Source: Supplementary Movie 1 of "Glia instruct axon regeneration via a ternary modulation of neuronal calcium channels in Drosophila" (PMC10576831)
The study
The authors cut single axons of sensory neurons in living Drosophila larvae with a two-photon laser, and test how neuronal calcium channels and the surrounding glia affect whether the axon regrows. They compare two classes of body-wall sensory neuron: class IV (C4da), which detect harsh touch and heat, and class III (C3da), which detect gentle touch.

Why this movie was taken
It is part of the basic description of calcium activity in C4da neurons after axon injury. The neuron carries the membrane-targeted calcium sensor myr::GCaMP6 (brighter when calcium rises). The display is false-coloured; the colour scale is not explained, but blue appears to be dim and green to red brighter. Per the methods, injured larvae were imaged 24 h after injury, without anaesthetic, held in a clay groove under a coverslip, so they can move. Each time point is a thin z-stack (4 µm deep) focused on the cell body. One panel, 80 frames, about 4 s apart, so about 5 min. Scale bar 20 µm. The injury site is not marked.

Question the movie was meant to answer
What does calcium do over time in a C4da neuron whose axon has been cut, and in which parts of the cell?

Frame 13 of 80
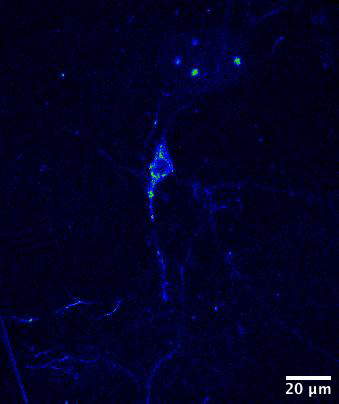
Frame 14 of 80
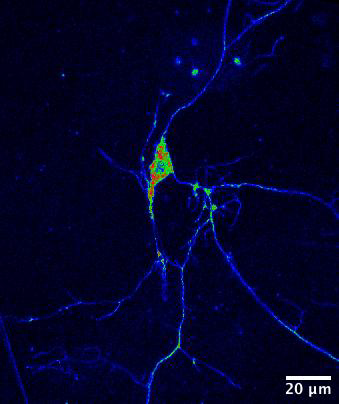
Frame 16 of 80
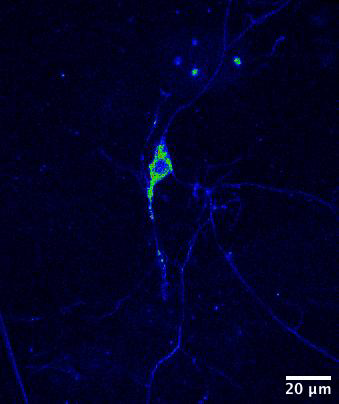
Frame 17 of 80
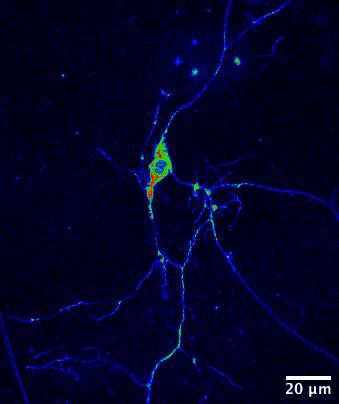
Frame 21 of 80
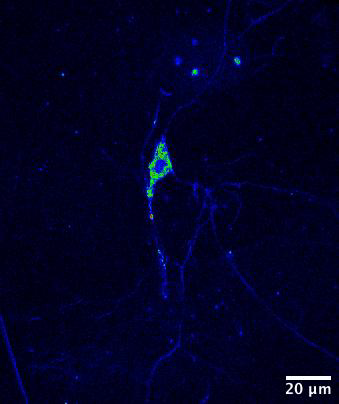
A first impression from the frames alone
Calcium transients reach the node on the candidate axon stump but not its blunt end. Seen: the blunt end is among the most visible parts of the cell at rest (frames 10-12, 25, 41, 59), yet it does not brighten when the node a few µm above it lights strongly (frames 14, 29, 47-50, 64). In several peaks it looks slightly fainter than just before (46 to 47, 61 to 64), but this may be a contrast effect. Inference: the end could be a stump tip with raised resting calcium, few voltage-gated channels or a resistive barrier. It could also be packed with sensor-rich membrane, or be a retraction bulb. A compartment uncoupled from the cell's activity would matter, because local calcium at a cut end could influence regrowth. The process is not confirmed as the axon, and the end may lie at a different depth from the node.

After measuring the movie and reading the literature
Patch at cut axon's end ignores calcium spikes
In one injured nerve cell, calcium spikes run down the cut axon but stop at a faint 8 µm patch at or just beside the laser-cut site marked by the authors, so the patch is more likely scar or debris than a special calcium-silent part of the living axon, although this was not tested directly.

What the patch is made of cannot be tested here: the movie has one colour channel, a projected stack and no membrane marker, and it shows one neuron.

What is seen is firm. The cut neuron fires cell-wide calcium spikes. In 5 of 5 isolated events the node on the axon and the tube below it brighten one- to nearly three-fold; the last 8 µm rises above its noise in 0 of 5. A 7.5% response would have been detected, a 5% response would not; this corrects my first draft. Silence is not perfect. The whole end has a coupling of 6%, marginally outside the null, and its upper part 11%, with one event above noise. Haze from nearby dendrites accounts for some of this. Drift is at most 0.3 pixel and the end is not saturated. The spike does not stop at the node, as the first reader wrote; it continues about 8 µm and falls away within 3 µm. The suggested dimming is not confirmed.

Where the patch lies explains most. Fig. 1a shows this same neuron with the injury site circled. By my alignment the circle covers the lower part of the patch, which is the part with no detectable response; the upper 2.5 µm lies outside. The process is therefore the axon, and its silent end is at the cut. Other stills, judged by eye, fit. Injury-site blobs in Supplementary Fig. 1b-e and a blob at the axon's lower end in Fig. 4a look unchanged during spikes. One stump end in Fig. 3a does brighten, so cut ends can follow spikes. In both other movies bright material is static beside responding axon, but those are class III neurons with small, movement-prone events. Earlier work on this neuron type describes an autofluorescent blob at the cut after prolonged laser exposure.

I infer scar, debris or a disconnected remnant (about 70%). The main rival is a living end whose sensor does not report spikes (about 22%). For it: the patch is faint, tubular and in line with the axon, its upper part keeps a small coupling, and Movie 3 has a static core inside a responding bulb. Vesicle build-up and barriers at cut ends are known elsewhere. Focus alone is unlikely, but slices are not available.

The paper neither plots nor discusses the stump end, though Fig. 1a lets one see it. What is left as new is small: one neuron, one patch. The practical lesson is that brightness at a cut end should not be read as raised calcium without a second channel.

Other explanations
1) Living stump end or retraction bulb whose sensor does not report the spikes (resealed partition, few channels, saturation, sensor trapped in vesicles), about 22%. For: in line with the axon; small positive coupling in its upper part; a bright bead within the live axon also changes little relative to its brightness; Movie 3 bulb core static within a responding bulb. Against: overlap with the injury mark; a stump end in Fig. 3a and, weakly, the axon end in Fig. 4a wgn-RNAi brighten with the spike. Saturation: resting tip (54-62) is dimmer than the node at peak (137), weak because sensor amount is unknown. Test needed: membrane marker or second channel; cannot be run.
2) Different depth, about 5%. Single-slice test cannot be run (stack is projected). Against: defocus alone does not bring dF/F from about 2 to under 0.1 unless unresponsive light dominates there, which is the explanation above.
3) Display contrast, saturation or movement, about 3%: drift at most 0.3 px and the tip is in the blue range; the tube just above, with lower rest signal, rises in 5 of 5.
4) Process is a dendrite: disfavoured, since the authors circle the injury site on it.

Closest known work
Nearest opened: PMC5561650 (passages read): same neuron type, laser axotomy, bright autofluorescent blob at the cut after prolonged UV laser; differs in having no calcium imaging and a different laser. Left as new: only that, in one C4da neuron, the patch at the marked cut does not follow spikes while the axon just above does. PMC10576831 (source, passages and figures read): same neuron and injury mark; no tip analysis. PMC3264548 (passages read): calcium spread seconds after a dendrite cut in class IV neurons; not 24 h, not a stump end. PMC10050709 (passages read): review of vesicle build-up and barriers at cut axon ends; supports the possibility of rival 1, no spikes. PMC4786431 (not opened, abstract only): class IV dendritic calcium transients, no axotomy.

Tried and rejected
Drift, repeated frames, saturation: rejected. Dimming at peaks: not confirmed. Perfect silence of the end: not supported, a small coupling remains in its upper part. First-draft sensitivity of +5%: withdrawn, now +7.5%. Bleaching as proof of autofluorescence: inconclusive. Weak isolated spots as controls: two faint spots, (172,311) and (194,316), had coupling above their null, dF/F 0.21 and 0.56 on very low rest signals (17 and 9), so they are not clean controls. Movie 2 as an independent repeat: weak. Six literature searches found no report of a spike-silent stump tip; keyword absence proves little.

